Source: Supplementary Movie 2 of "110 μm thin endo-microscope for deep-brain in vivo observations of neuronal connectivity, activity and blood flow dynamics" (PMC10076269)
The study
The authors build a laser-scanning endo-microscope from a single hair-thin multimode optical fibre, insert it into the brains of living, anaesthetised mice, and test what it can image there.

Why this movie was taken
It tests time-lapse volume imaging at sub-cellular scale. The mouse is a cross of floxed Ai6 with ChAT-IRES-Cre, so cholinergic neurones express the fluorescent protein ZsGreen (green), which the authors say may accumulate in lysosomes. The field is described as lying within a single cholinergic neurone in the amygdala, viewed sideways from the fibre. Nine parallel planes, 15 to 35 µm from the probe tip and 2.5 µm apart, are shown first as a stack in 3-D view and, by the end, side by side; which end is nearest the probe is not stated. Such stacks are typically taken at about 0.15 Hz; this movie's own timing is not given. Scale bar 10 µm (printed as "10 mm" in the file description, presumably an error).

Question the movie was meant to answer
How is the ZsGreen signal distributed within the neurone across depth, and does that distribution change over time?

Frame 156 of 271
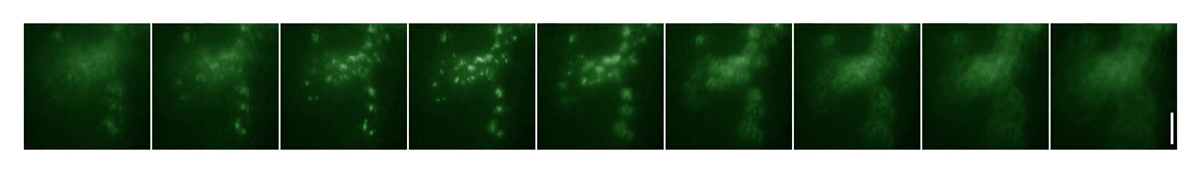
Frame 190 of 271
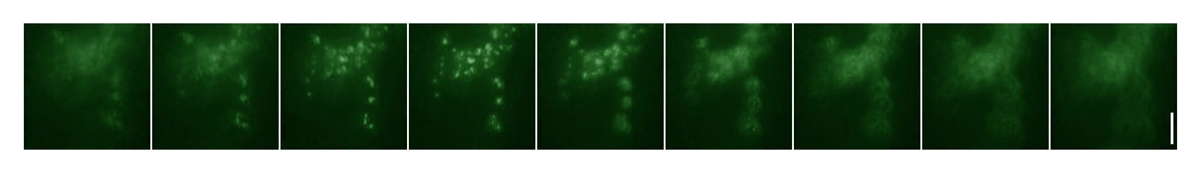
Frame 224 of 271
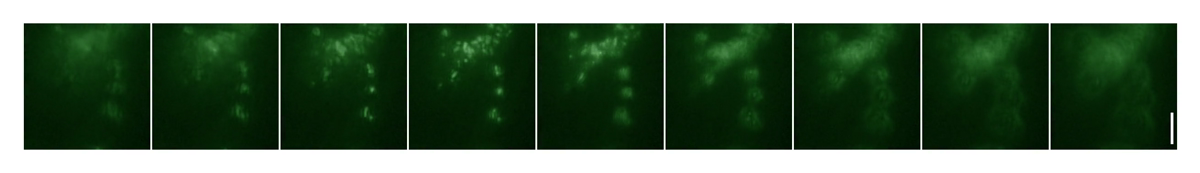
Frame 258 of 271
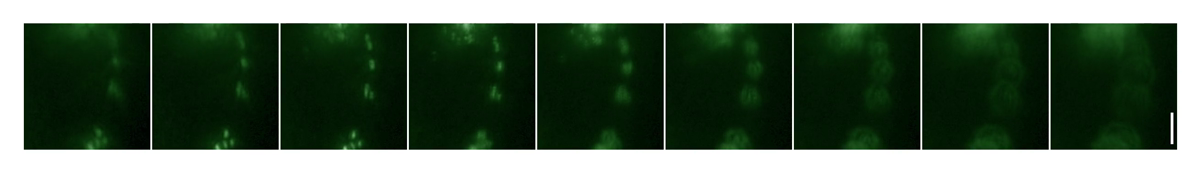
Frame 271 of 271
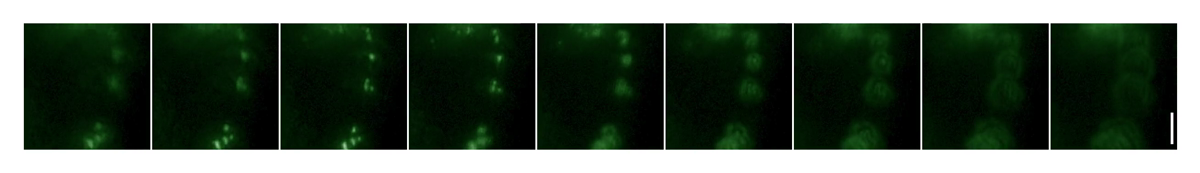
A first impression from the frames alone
One bright compartment leaves the soma, parks for several stacks and returns along the same line. Seen: a bright compartment at the soma's edge disappears and one of matching brightness appears 3-4 µm out, against the tissue drift. It rides with the tissue for several stacks, then lies about 3.7 µm nearer the soma in one stack, while the adjacent column moves less than 1 µm. In the ninth plane a faint defocused disc with a short bright streak at its centre appears near the trail at frames 224 and 232 and is gone by 240, which agrees with one discrete object leaving and returning. Known: in other neurones lysosomes move both ways along microtubules and pause or reverse (PMC6669925). Inference: this is motor transport of one ZsGreen-rich organelle between soma and process base. The caveat is that the outward step coincides with quickening drift, and identity is inferred between stacks.

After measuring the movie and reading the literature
A bright granule leaves a neuron's body and returns
Inside a nerve cell deep in a living mouse brain, one brightly labelled compartment appears to have moved about 4 micrometres out from the cell body, stopped for five image stacks, then moved back to the cell body's edge about 3 micrometres from where it began; this was seen once.

Limits first: this is one body, one excursion, one neurone. No lysosome label, motor block or post-mortem record exists, so the organelle and its motor are untested.

Neurones move degradative compartments along tracks in both directions, with pauses. Does this movie show one such trip despite drift and blending? The movie is a cross-fade, so I used the near-pure stacks at every fourth frame, registered on the right-hand column; soma puncta drift almost identically. In that frame a bright body sits at the lower soma edge through frames 204-216. At frame 220 it is 4.0 µm further out. It is outside for five stacks. At frame 240 it is 3.1 µm back towards the soma in plane 4, and by frame 248 it rests at the soma edge. Its brightness is similar throughout in plane 5, and light lost at one site is gained at the other.

The first reader's description needs two corrections. The body does not end where it began: it settles about 3 µm to the right. And the outward step does not fall in the fast drift: the column moves 1 px while the body moves 12. A dim spot seen at the starting place afterwards is a lesser neighbour.

Is it one object? At frame 240, displacement from the parked site grows from 3 px in plane 8 to 9 px in plane 3, while the column spot stays within 1 px. The slope is reversed at frame 220. Both transition stacks fit planes being scanned in one order, so the body may have been caught in transit. This is supportive only: across planes 3-6 the slope (2.5 px) barely exceeds that of one of four parked stacks (2.2 px), planes 7-8 are noisy, and a projection test at the arrival site disagrees in low-contrast planes. Two separate compartments remain possible at about 8%.

If the typical 0.15 Hz rate applies, the pause lasts about 30 s and the return runs at about 0.4-0.7 µm/s. That is plausible for motor transport, though below mean LAMP1 speeds in mouse axons in vivo (1.5-2.4 µm/s). Dendritic lysosomes in culture also stall. Diffusion or flow is not excluded.

The source paper says that possibly lysosomal puncta migrate within the neurone; its figure is one static stack, and the passages found give no track or reversal. The other movies cannot test repetition. The movement is well seen; the mechanism is not. It is a new instance of known behaviour in an unusual place.

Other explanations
1. Two different compartments, one leaving as another appears (about 8%). For: identity between stacks is inferred; other dim spots use the trail (plane 4 at (43,62) in f216; f244 at (41,62) in plane 5 and (45,59) in plane 4). Against: site-to-site swap of light, similar plane-5 flux, and the f240 displacement slope.
2. Drift or local deformation (about 3%). For: drift quickens in 212-216 and 220-224. Against: the outward step falls in 216-220 with 1.0 px of drift, and larger drifts at 228-236 leave the body parked.
3. Cross-fade artefact (about 1%). It explains doubled spots in 217-219 and 237-239, but the positions hold in pure stacks.
4. Real movement without motors: diffusion or cytoplasmic flow (about 15-20%). Against: little motion for many stacks, then 10-12 px steps along an oblique line. For: one event, coarse sampling.
5. Non-lysosomal body, for example a ZsGreen aggregate, autophagosome or lipofuscin (about 40%, independent of the above). Nothing here separates these.

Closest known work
Nearest: PMC9718525 (opened). LAMP1-, RAB7- and NPY-tagged organelles in thalamocortical axons in living mouse cortex; LAMP1 means 2.37 µm/s anterograde and 1.48 µm/s retrograde, with pauses; direction changes are described for NPY. Same: in vivo two-way transport with pauses. Differs: axons, superficial cortex, identified organelles, many events. Left as new: the setting only (soma edge, deep cholinergic neurone), in one unlabelled-identity event.
PMC6669925 (opened): lysosomes in dendrites of cultured hippocampal neurones stall at actin patches; it cites two-way lysosome movement. Differs: culture, dendrites.
PMC11621854 (opened): dendritic lysosome positioning in cultured neurones; no matching event in passages read.
PMC10798506 (opened): same technique, a ZsGreen cholinergic neurone in several focal planes; no tracking in passages read.

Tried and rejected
Automatic search for vanishing puncta: 9 of 1,123 punctum-steps lost over 60% of signal within 3 px, 0 of 175 in the column. It caught the 236-240 return but missed the known 216-220 step, so it gives no event frequency. Plane-6 fits are unreliable: plane 3-to-6 offsets reach about 6 px in parked f224, so an earlier speed of 0.8-1.0 µm/s based on them is withdrawn. In planes 3-to-5 the f240 offset is 5.2 px against 1.2-3.6 px in the 12 other stacks. Template matches at f220 p7 and f244 p6/p8 failed. Fractions in planes 1-3 and 8-9 have poor controls. Rejected: exact return to the starting point; drift as cause of the outward step.

